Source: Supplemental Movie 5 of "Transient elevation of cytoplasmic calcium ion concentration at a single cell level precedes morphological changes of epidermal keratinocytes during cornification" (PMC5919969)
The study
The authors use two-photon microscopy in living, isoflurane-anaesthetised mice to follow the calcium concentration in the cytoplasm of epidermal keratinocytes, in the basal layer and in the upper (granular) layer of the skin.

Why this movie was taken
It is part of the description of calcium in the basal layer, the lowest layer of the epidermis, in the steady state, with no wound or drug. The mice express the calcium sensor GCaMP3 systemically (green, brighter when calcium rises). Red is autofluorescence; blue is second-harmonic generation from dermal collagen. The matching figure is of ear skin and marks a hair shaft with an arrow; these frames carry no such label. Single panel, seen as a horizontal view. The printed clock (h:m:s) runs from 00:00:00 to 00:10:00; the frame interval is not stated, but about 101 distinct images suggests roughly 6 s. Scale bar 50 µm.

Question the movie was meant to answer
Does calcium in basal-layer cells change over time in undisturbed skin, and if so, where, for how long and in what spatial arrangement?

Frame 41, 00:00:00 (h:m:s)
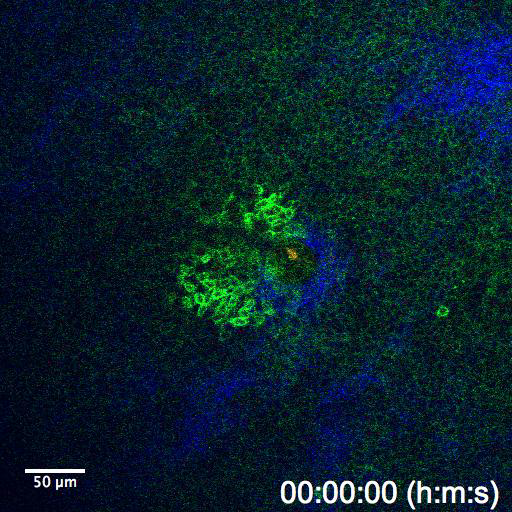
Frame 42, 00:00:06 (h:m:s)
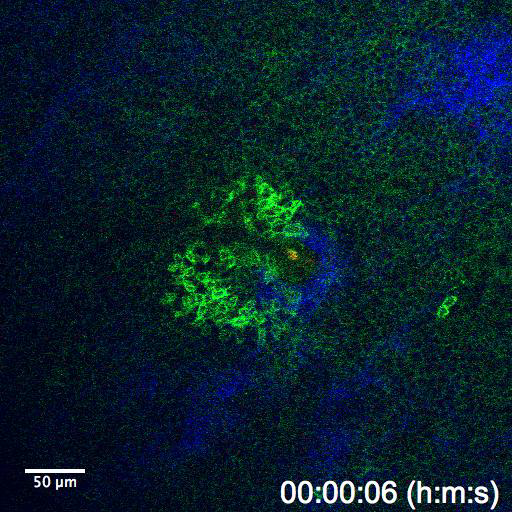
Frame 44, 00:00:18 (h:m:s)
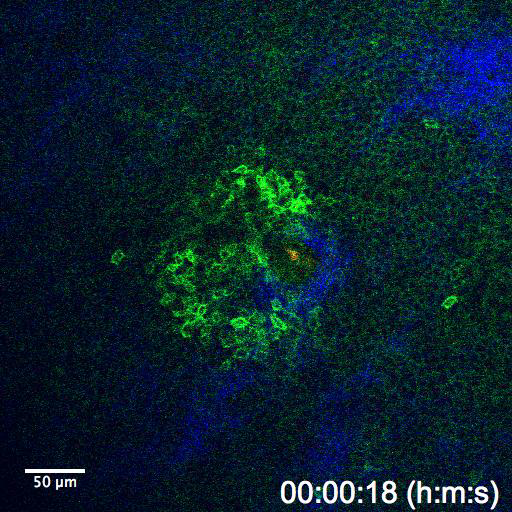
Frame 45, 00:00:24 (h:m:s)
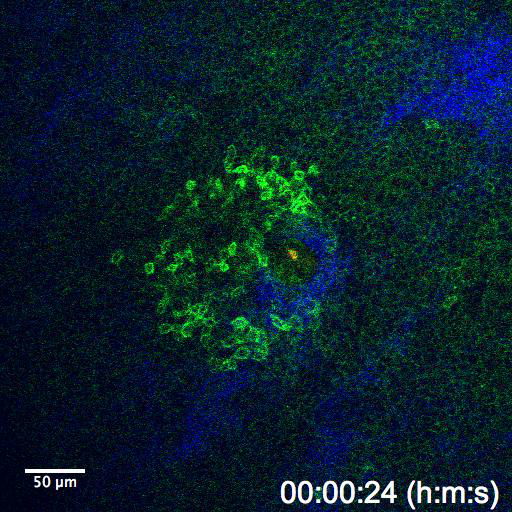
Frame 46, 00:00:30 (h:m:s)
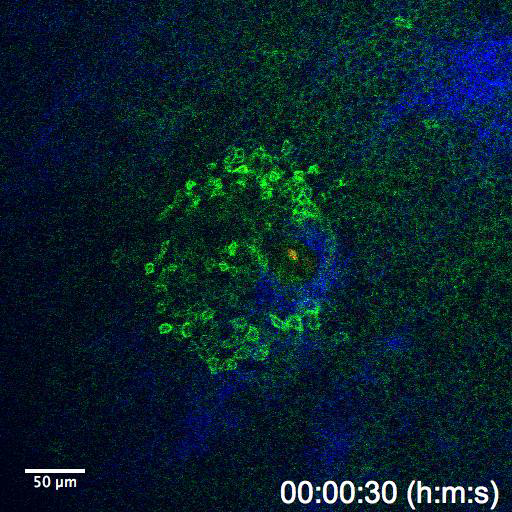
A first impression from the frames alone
Two spontaneous calcium waves about six minutes apart follow nearly the same cell-by-cell route. Seen: the active-cell pattern at 6:06 closely matches 0:00, and 6:18 matches 0:12. The match includes the two patches, the gap, the upper-patch outline and a slanted strand of cells at the shaft edge. Inference: the sheet has a fixed ignition site and a stable map of coupling or excitability, so participation is not redrawn each time. Waves in resting epidermis are known, but a stereotyped repeat of one route would mean a lasting functional neighbourhood tied to this follicle.

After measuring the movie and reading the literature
Two skin calcium waves share most cells
When two spontaneous calcium waves swept the skin beside one mouse hair follicle about six minutes apart, 44 of the 46 nearby cells that lit up in the second had also lit up in the first, but no repeated order was found beyond simple outward spread, and the cells that stayed dark may simply be unable to show a signal.

Beside one hair follicle in resting mouse ear skin, a calcium wave is already spreading when recording starts, and another ignites at 5:24. The first reader said the second repeats the first cell by cell. Part of that stands, for one follicle and two waves.

One test the idea needs did not help it. If skipped cells are skipped for functional reasons, they should be able to signal at other times. None of 36 did in 61 quiet frames, but only 3 of 44 responders did either. The question stays open and leans, if anything, towards a dull answer.

The likeness is real. Drift is at most 0.1 pixel and no frames are reused. Images 6:06 apart correlate at 0.65; shifting one by one or two cell widths removes the match. But a blurred wave multiplied by the resting cell mosaic predicts nearly as much.

I therefore outlined cells from quiet frames, leaving out follicle and shaft shadow. Of 102 cells within 79 µm, 44 responded in both waves, 20 only in the first, 2 only in the second, 36 in neither. Shuffling second-wave responders among cells at similar distance and direction gives about 36 shared cells and never more than 41. Agreement survives allowance for packing, contrast and brightness, and holds in densely packed cells alone. Still, 20 of 64 first-wave cells did not rejoin, and the second wave is about half the size.

The order does not repeat in detail. Both waves move outward, about 366 s apart, but with distance removed a cell's earliness in one wave does not predict the other: rho 0.11 or below, once significantly negative. A strong shared order would probably have been seen; a weak one would not. 'Nearly the same route' overstates it; 'nearly the same recruits' is fair. The fixed ignition site is inferred, since the first start was not filmed.

The reading I favour is a repeated follicle-side source and cells that differ in some lasting way. Whether that difference is readiness to signal, or only being basal, in focus and well labelled, is untested. Silent cells are more widely spaced, so some may be suprabasal. I put the two about equal.

The source paper already states that these waves recur, start around follicles, and that spikes recur in the same cells; its figures do not compare successive waves. Later work found activity maps partly persistent at 30 minutes and much less at a day. What is added is a count of shared cells against spatial chance, and an order that was not seen to repeat: a modest new case. No other opened movie has a follicle wave.

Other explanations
1. Static optics or anatomy: silent cells are suprabasal, weak expressers or segmentation errors. FOR: wider spacing; 0 of 36 flashed in quiet frames and 1 of 36 against 8 of 44 at the lowest threshold; the spinous layer is reported silent (PMC10140546). AGAINST: agreement survives packing, contrast and baseline controls and holds in dense cells; resting brightness is similar (31.0 against 28.9, p=0.06). Not excluded; about 0.45.
2. Two circular waves sharing a centre and the shaft shadow. FOR: explains timing and most of the image match. AGAINST: 44 shared cells exceeds the shuffled maximum of 41 within radius and quadrant bins. About 0.08.
3. Duplicated frames: excluded.
4. Laser effect: the authors' plot shows wave frequency varying from 0 to 3 (normalised) with no steady rise, and 0 above about 115 mW; imaging used 38.8 mW. Not tested here; low.
5. A diffusing messenger from one source with fixed per-cell sensitivity, rather than gap junctions: same data; cannot be separated.

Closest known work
Nearest: PMC5919969 (source, opened): this movie; recurrence, follicle origin and reuse of the same cells stated in words.
PMC10140546 (opened in passages): mouse basal layer, GCaMP6s; rare waves over hundreds of cells; repeated spiking of single cells and a three-cell cluster; activity-map correlation 0.37 at 30 min and 0.14 at 24 h, with no fixed hotspots; Cx43 loss makes signalling more restricted and repeated. Same: short-term spatial persistence. Differs: whole-map overlap, not two follicle waves compared for membership and order.
PMC6312409 (opened in passages): periodic waves in adult cochlea ex vivo, gap-junction-blocker sensitive, start and end points vary. Differs in tissue and no membership test.
PMC5317010 and PMC3963930 (abstract openings only): fly disc waves; mechanically triggered keratinocyte waves.
Left as new: a count of shared cells against spatial chance for one pair of waves, and the absence of a repeated order.

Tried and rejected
Pixel correlation as proof of cell identity: envelope times resting texture nearly reproduces it. Cell order: peak, centroid, half-fall and half-rise times, several spatial fits; none positive beyond shared radius; half-rise had only 12 usable cells because wave 1 is cut off. Competence of silent cells from quiet-frame flashes: low power, leaning towards the dull rival. Recurrence of clusters in S2: the first detector picked up background; a stricter one gave 2 pairs, within the shuffled range. Movies S6 and S7 (granular layer) not opened.

